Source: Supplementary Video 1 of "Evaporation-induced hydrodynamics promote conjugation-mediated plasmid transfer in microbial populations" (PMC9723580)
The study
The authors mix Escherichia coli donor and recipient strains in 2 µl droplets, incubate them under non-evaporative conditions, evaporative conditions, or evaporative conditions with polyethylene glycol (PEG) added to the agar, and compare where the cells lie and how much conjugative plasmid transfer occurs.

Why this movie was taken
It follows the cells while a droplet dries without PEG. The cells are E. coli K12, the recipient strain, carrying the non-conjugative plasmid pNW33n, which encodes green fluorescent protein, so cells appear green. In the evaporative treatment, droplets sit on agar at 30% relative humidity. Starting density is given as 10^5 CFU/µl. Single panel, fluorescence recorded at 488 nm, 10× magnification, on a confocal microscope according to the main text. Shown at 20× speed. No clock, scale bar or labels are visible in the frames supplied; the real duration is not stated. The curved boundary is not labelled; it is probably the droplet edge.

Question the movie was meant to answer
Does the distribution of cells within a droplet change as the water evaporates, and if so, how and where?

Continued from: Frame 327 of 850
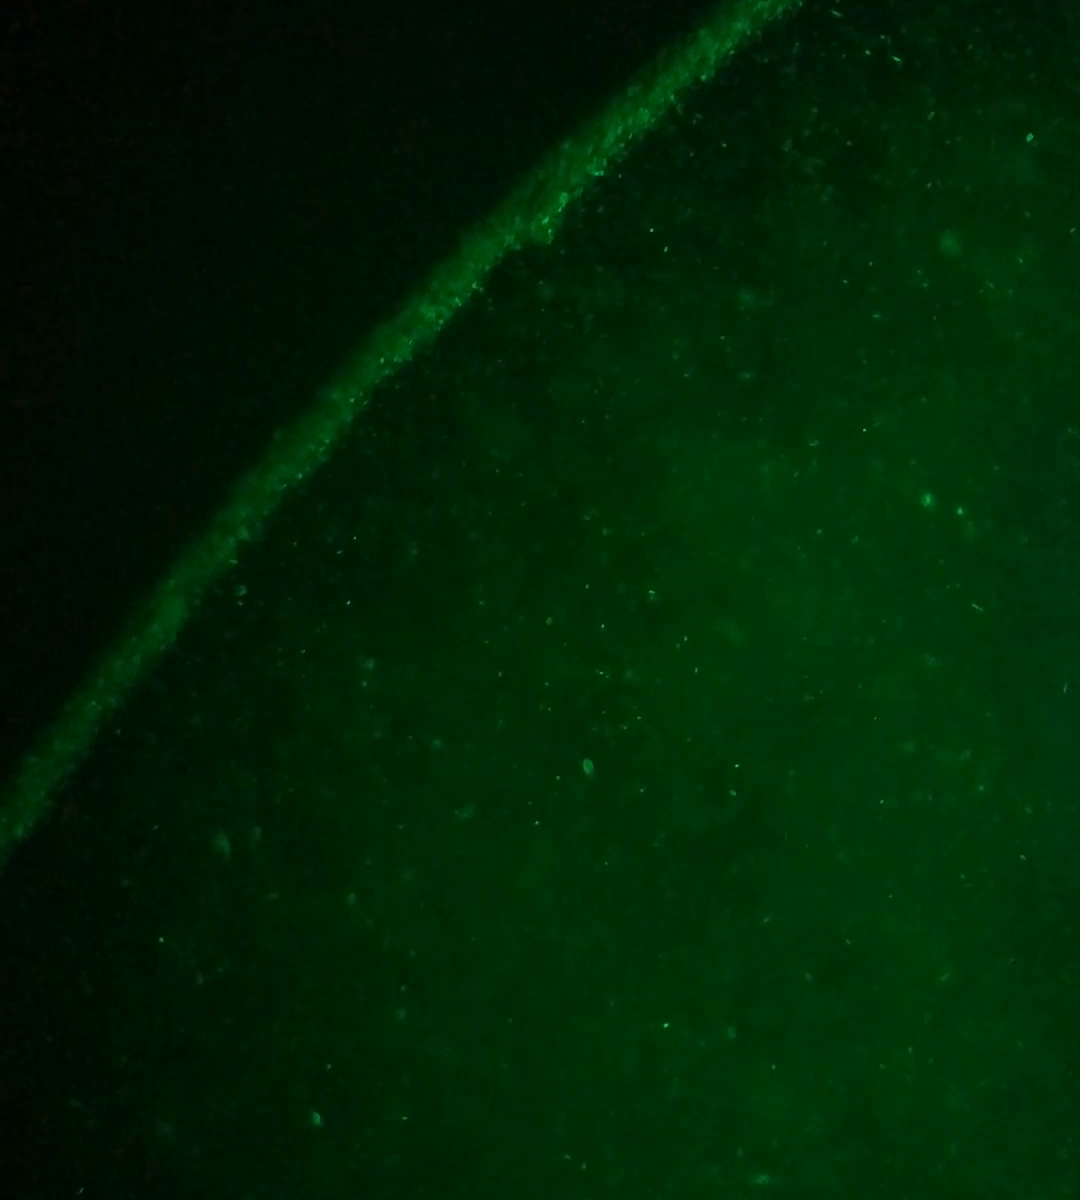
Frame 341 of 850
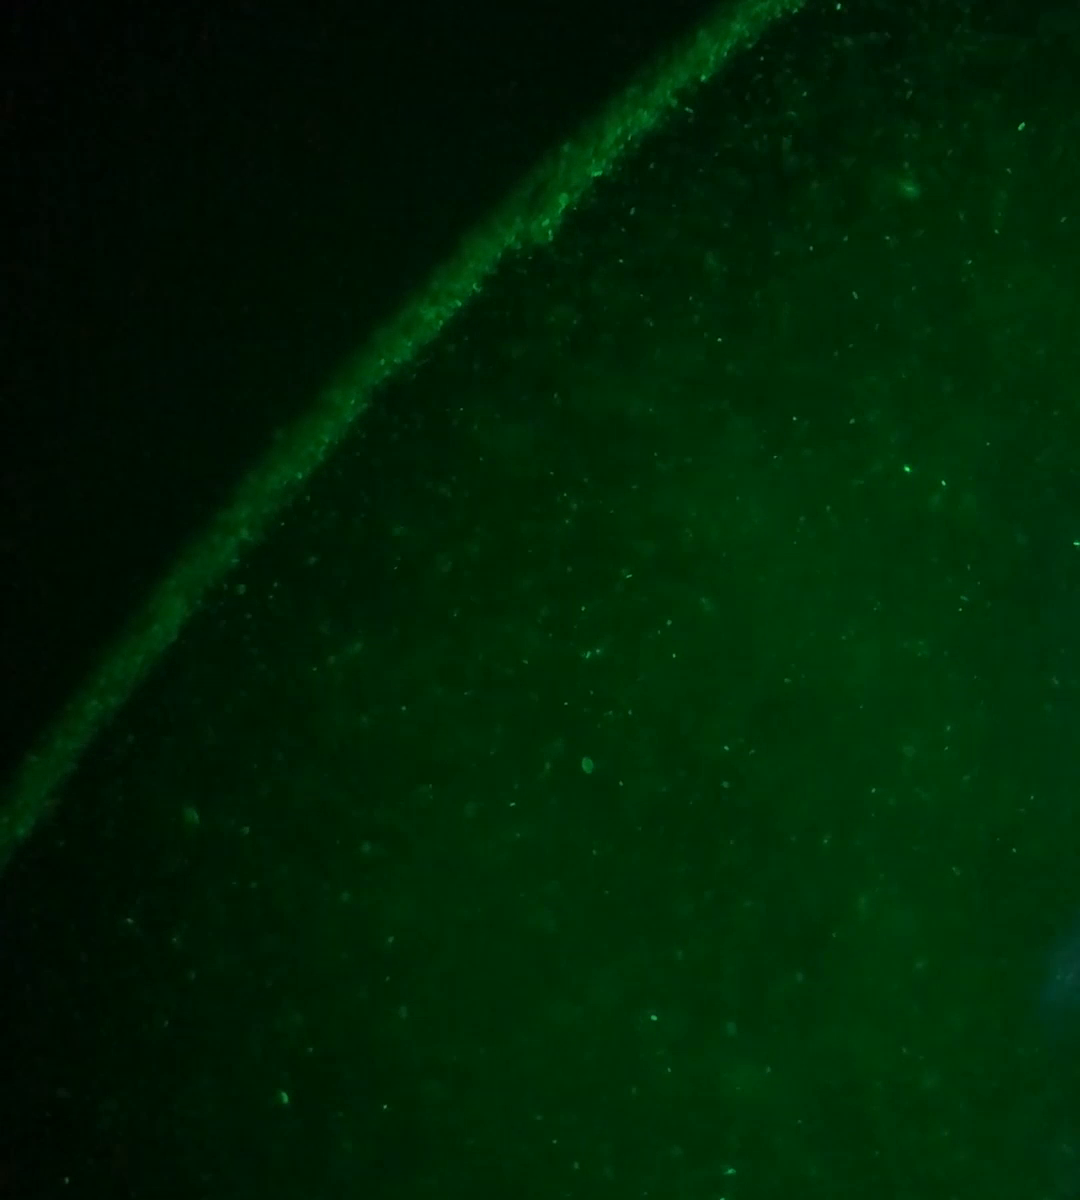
Capillary flow is still carrying cells to the rim, and the pair tracked inside the bulge seems to show a delivery: the leading cell approaches the deposit and appears to reach its inner face, becoming hard to tell from cells packed there. Its neighbour follows but lags, so their gap widens further. That again supports two separate cells in liquid layers of different speed.

Farther in, a large blurred body travels much farther than sharp cells around it and becomes more distinct on the way. It probably starts higher in the film, where flow is faster, and is brought toward the focal plane as the liquid thins or as it sinks. Another close pair deeper in moves outward almost in step, its leading member sharpening too, so these two probably occupy similar layers.

The interior oval and a body beside the rim remain fixed, probably held by the agar. The band does not measurably thicken: arrivals are visible one by one, but each adds little.

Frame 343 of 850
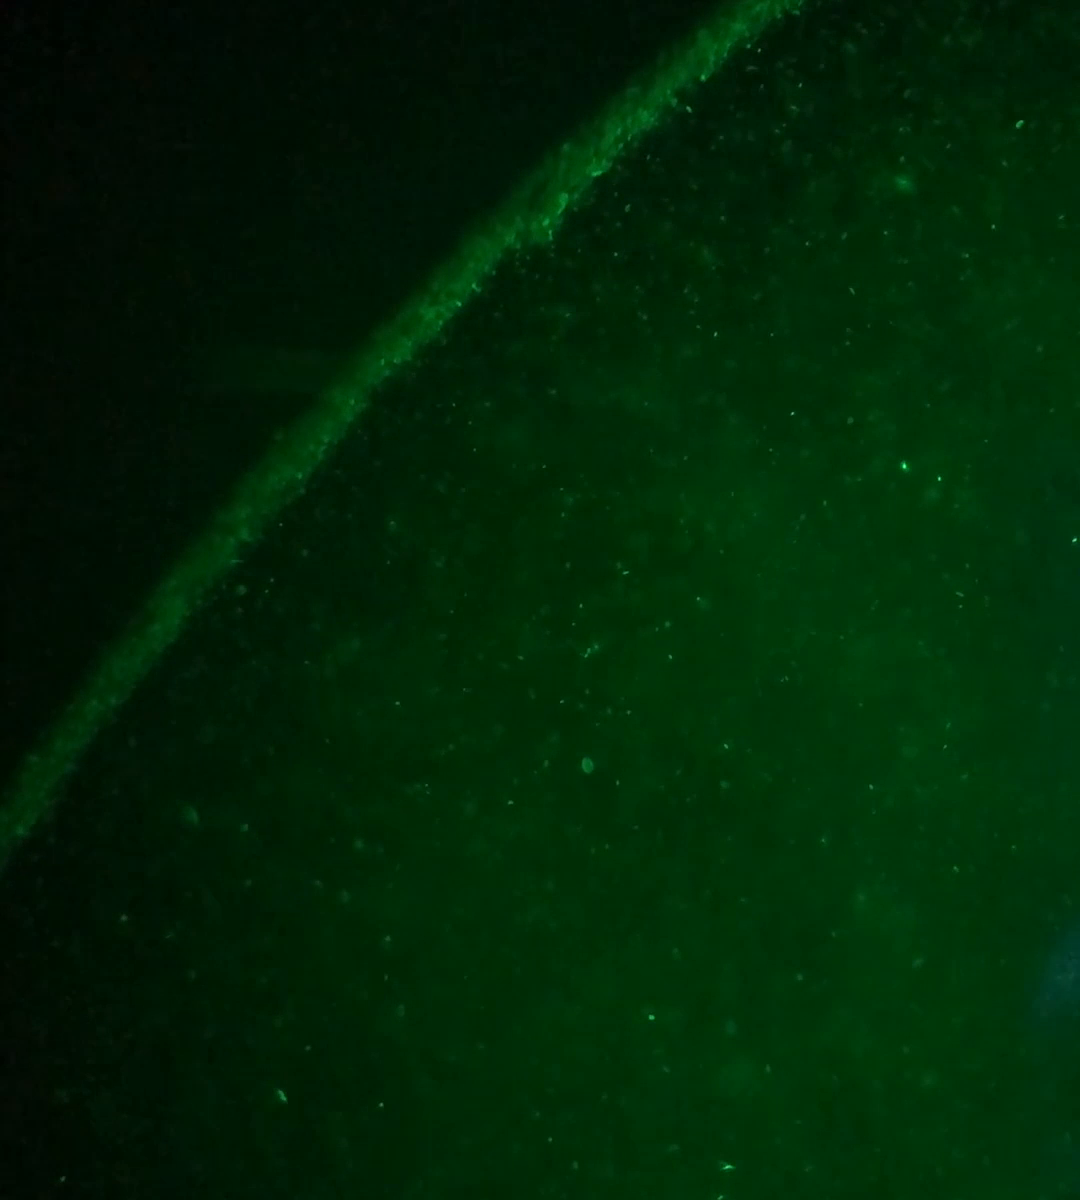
The drop keeps exporting cells at about the same pace, with no change of regime over this very short interval. Free cells in widely separated parts of the interior, including the blurred clump and the rod near it on the bulge side, each take a small step toward their nearest stretch of rim, as expected while capillary flow continues to replace water lost there.

The deeper pair still travels outward together. Its trailing member may gain slightly on the leader, but the difference is too small to show that they lie in different liquid layers.

The interior oval and the body beside the rim stay fixed, as do cells packed along the deposit's inner face, so cells already delivered are not being washed back. The band gains no measurable thickness. More faint specks are distinguishable in the cell-poor strip inside the bulge, but their abrupt appearance is probably a change in video compression, not a sudden influx of cells.

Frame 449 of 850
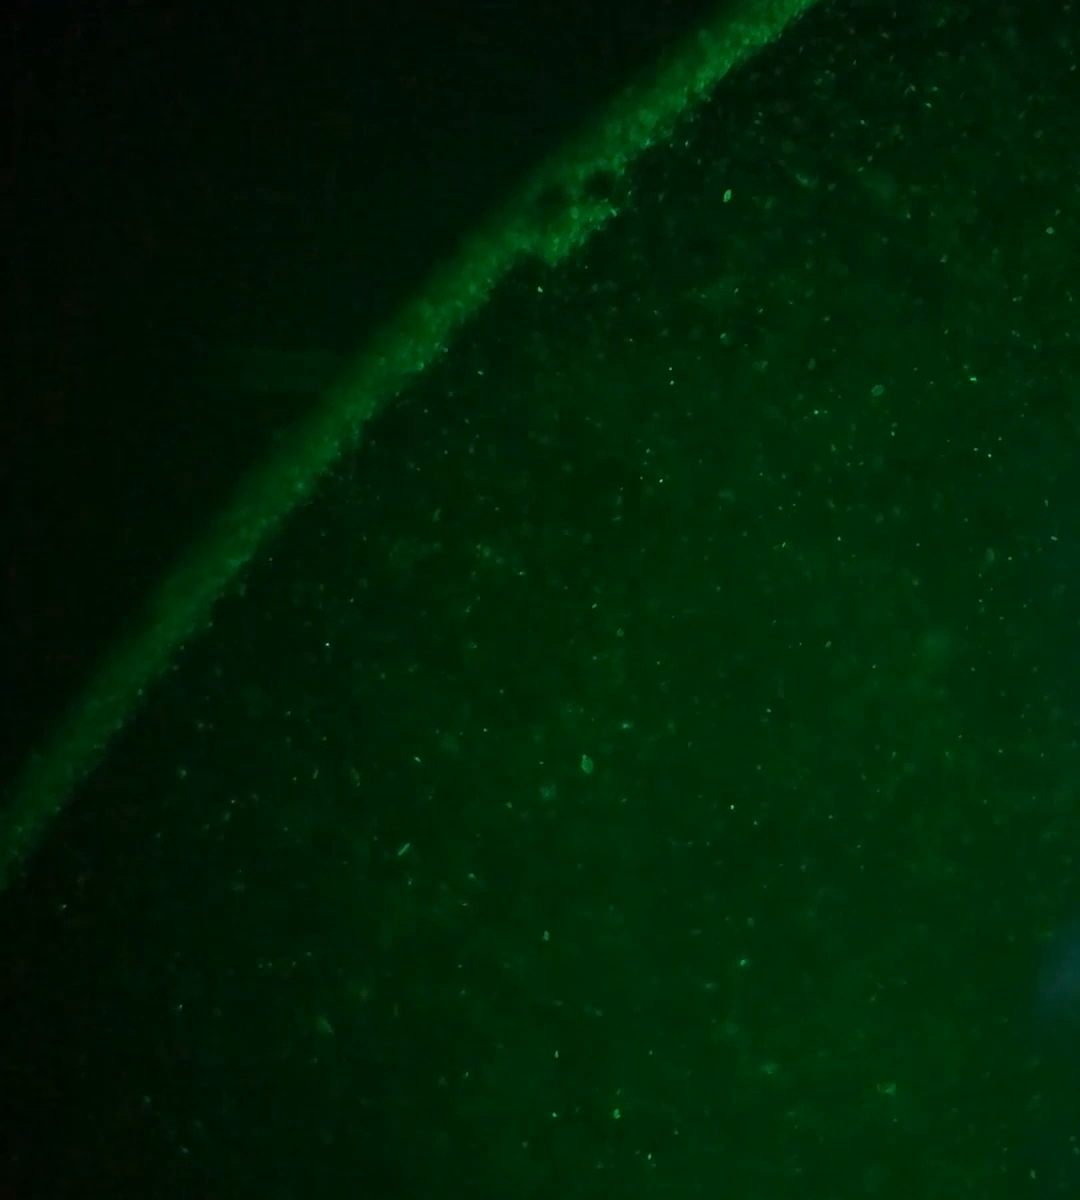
The rim deposit keeps accreting inward as the drop dries, but it now proves locally deformable. A dark gap opens within the bulge and persists. Late in the interval a second gap appears beside it, and packed cells arch around both on the drop's inner side. Because the inner margin shifts abruptly, previously delivered cells have probably been displaced rather than only supplemented by new arrivals, so my picture of a fixed deposit was too rigid. A bubble, non-fluorescent debris or uneven local drying could exclude cells there; the movie cannot separate these.

Radial flow still feeds the rim. The bright interior clump crosses much of the way toward the bulge fairly steadily, with its longest step at the end, while a dimmer body behind it falls back, consistent with different heights in the film. The interior oval stays anchored.

Diffuse interior glow fades while many sharp cells remain, as expected if the liquid thins, with bleaching possible. Export is therefore incomplete.

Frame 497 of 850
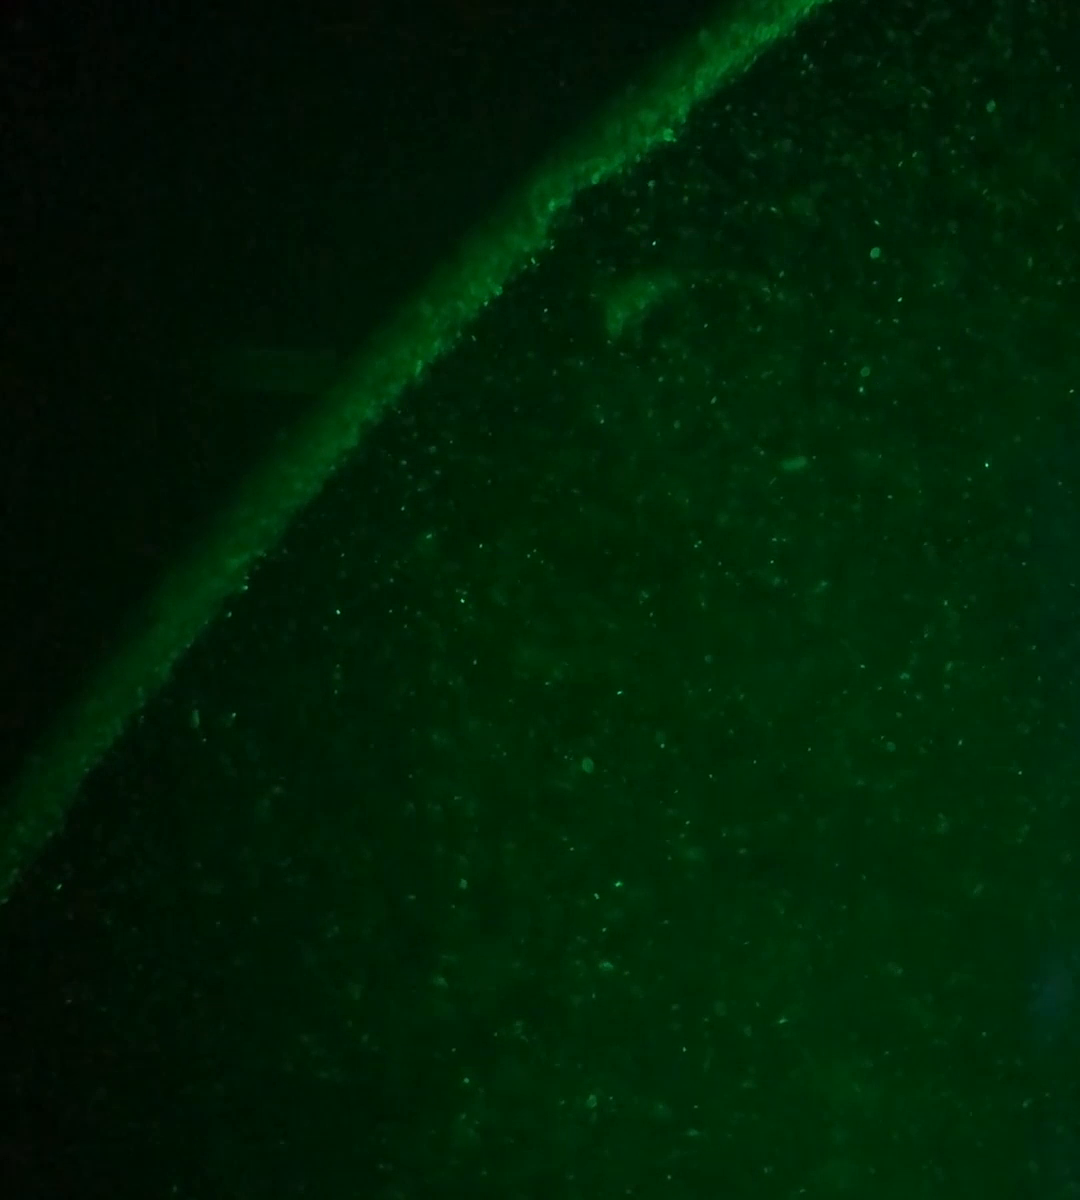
The drop now loses part of its rim deposit back to the interior. The dark gaps in the bulge join into a cell-free cleft, and the packed cells on its inner side break away as one raft. The raft then moves steadily inward, leaving a notched margin that largely smooths over. My earlier statement that delivered cells are not washed back was therefore too strong.

Capillary flow has not reversed: a large blurred body deeper in travels steadily outward and sharpens as the raft approaches, while the anchored oval stays put. Opposite movements at once suggest different layers or a local force. The raft may ride an inward surface-tension-driven flow along the drop's upper surface, or be pushed by an expanding bubble; neither is resolved.

The raft's cells stay together for most of the journey, so they are at least loosely cohesive. At the end it blurs, probably leaving the focal plane, and a faint arc of fluorescence extends from it, perhaps cells drawn out along a curved interface. Elsewhere the deposit persists, so retention fails only locally.

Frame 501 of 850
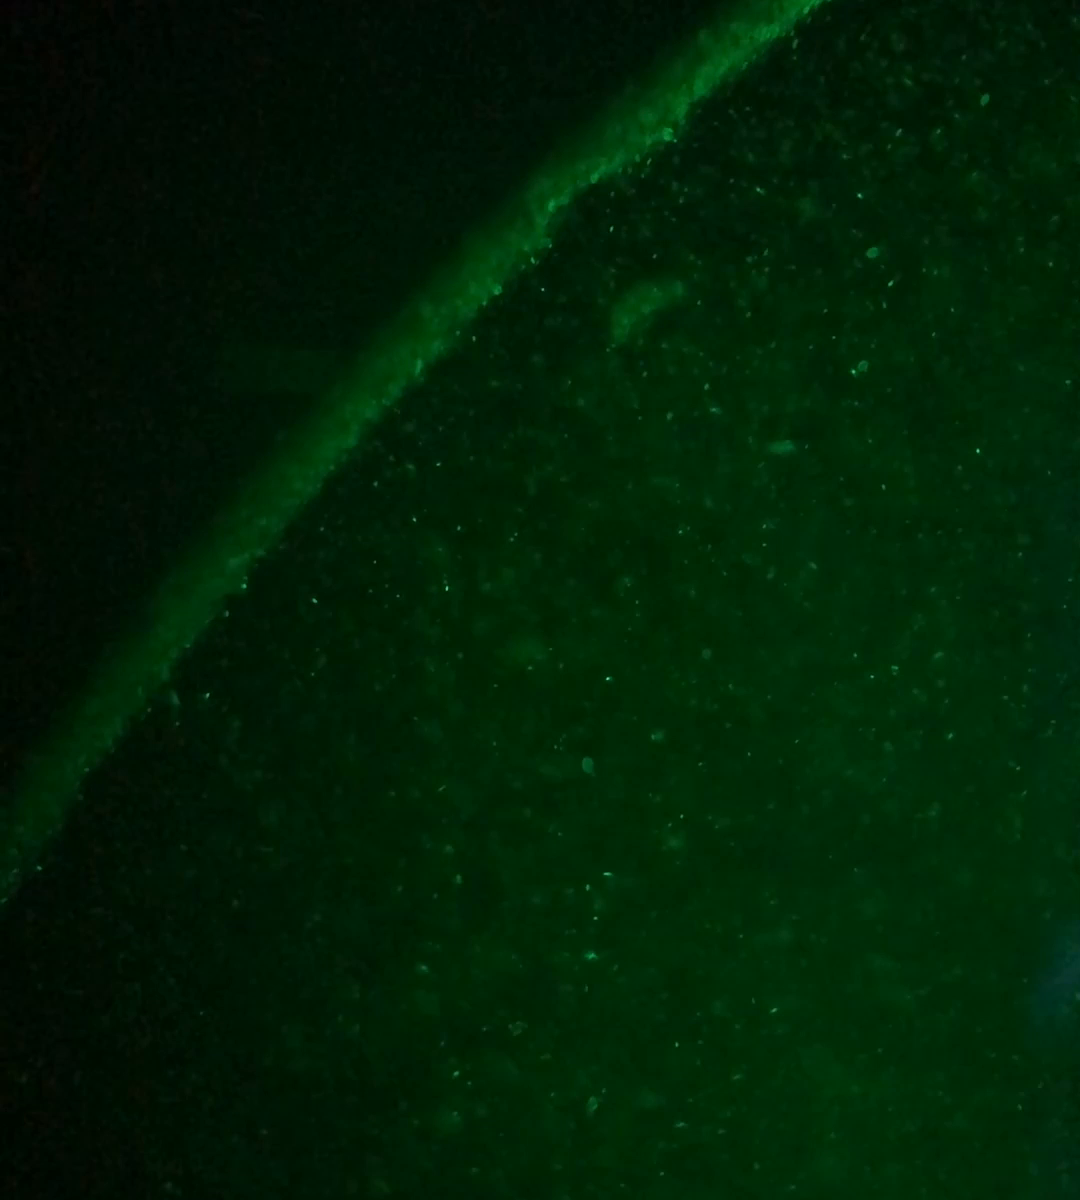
The detached raft keeps creeping inward while free cells around it continue toward the rim, so the two opposed motions persist side by side. The elongated clump deeper in, the bright cells inside the cell-poor strip and a body close to the deposit all move outward, by more than the raft moves inward; the interior oval stays anchored. This confines the inward transport to the raft itself, perhaps at a different height in the film, and argues against a general reversal of capillary flow.

The raft stays whole as a crescent with a more distinct outline, which supports cohesion among its cells. The faint arc trailing from it disappears abruptly, so it no longer supports my idea of cells drawn out along an interface; a short-lived interface or video compression could explain it.

Farther in, a single cell catches up with a slow, ring-like body and lies beside it. Unequal speeds can thus bring bodies together, although contact is unproven. The rim deposit does not visibly thicken.

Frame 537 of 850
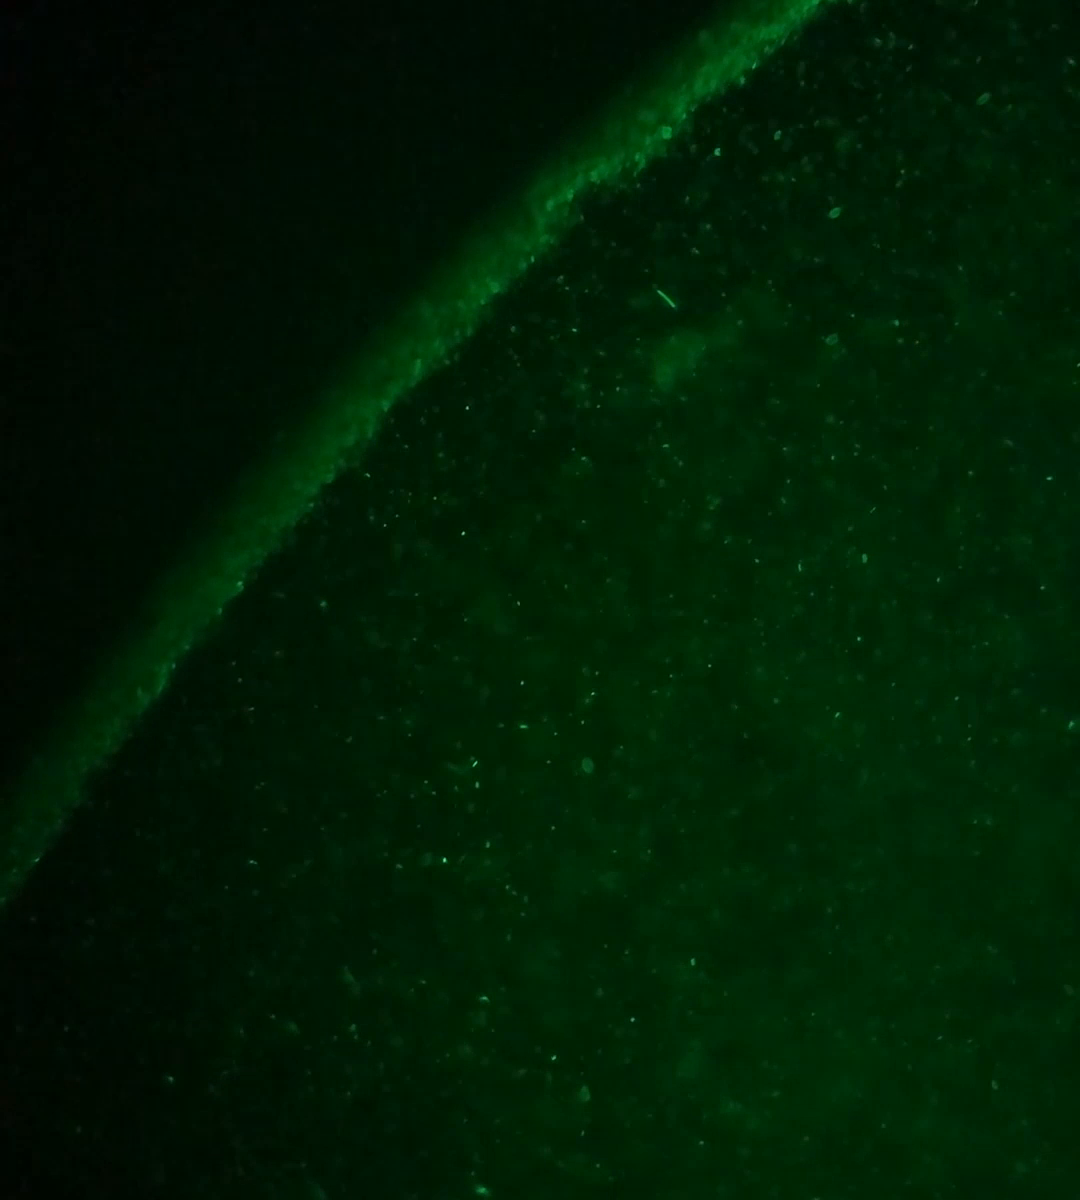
The drop's outward flow appears to bend around the inward-creeping raft. The elongated body I called a clump sharpens into a thin filament several times longer than neighbouring cells, probably an undivided *E. coli* cell or a short chain. It heads for the rim, slows slightly and turns sideways as it nears the raft, speeds up while passing its flank, then curves back behind it on the rim side. It rotates throughout and ends pointing roughly toward the rim, as a passive rod would in curved or sheared flow.

This detour suggests that the raft, or an unseen bubble beneath it, disturbs the filament's liquid layer, so my idea that they move independently at different heights is weaker. The raft also blurs and loses its crescent outline, probably because it leaves the focal plane, although loosening is possible.

Two ring-like bodies nearby move outward at unequal speeds and the interior oval stays anchored, so capillary flow continues; the rim deposit gains little visible thickness.

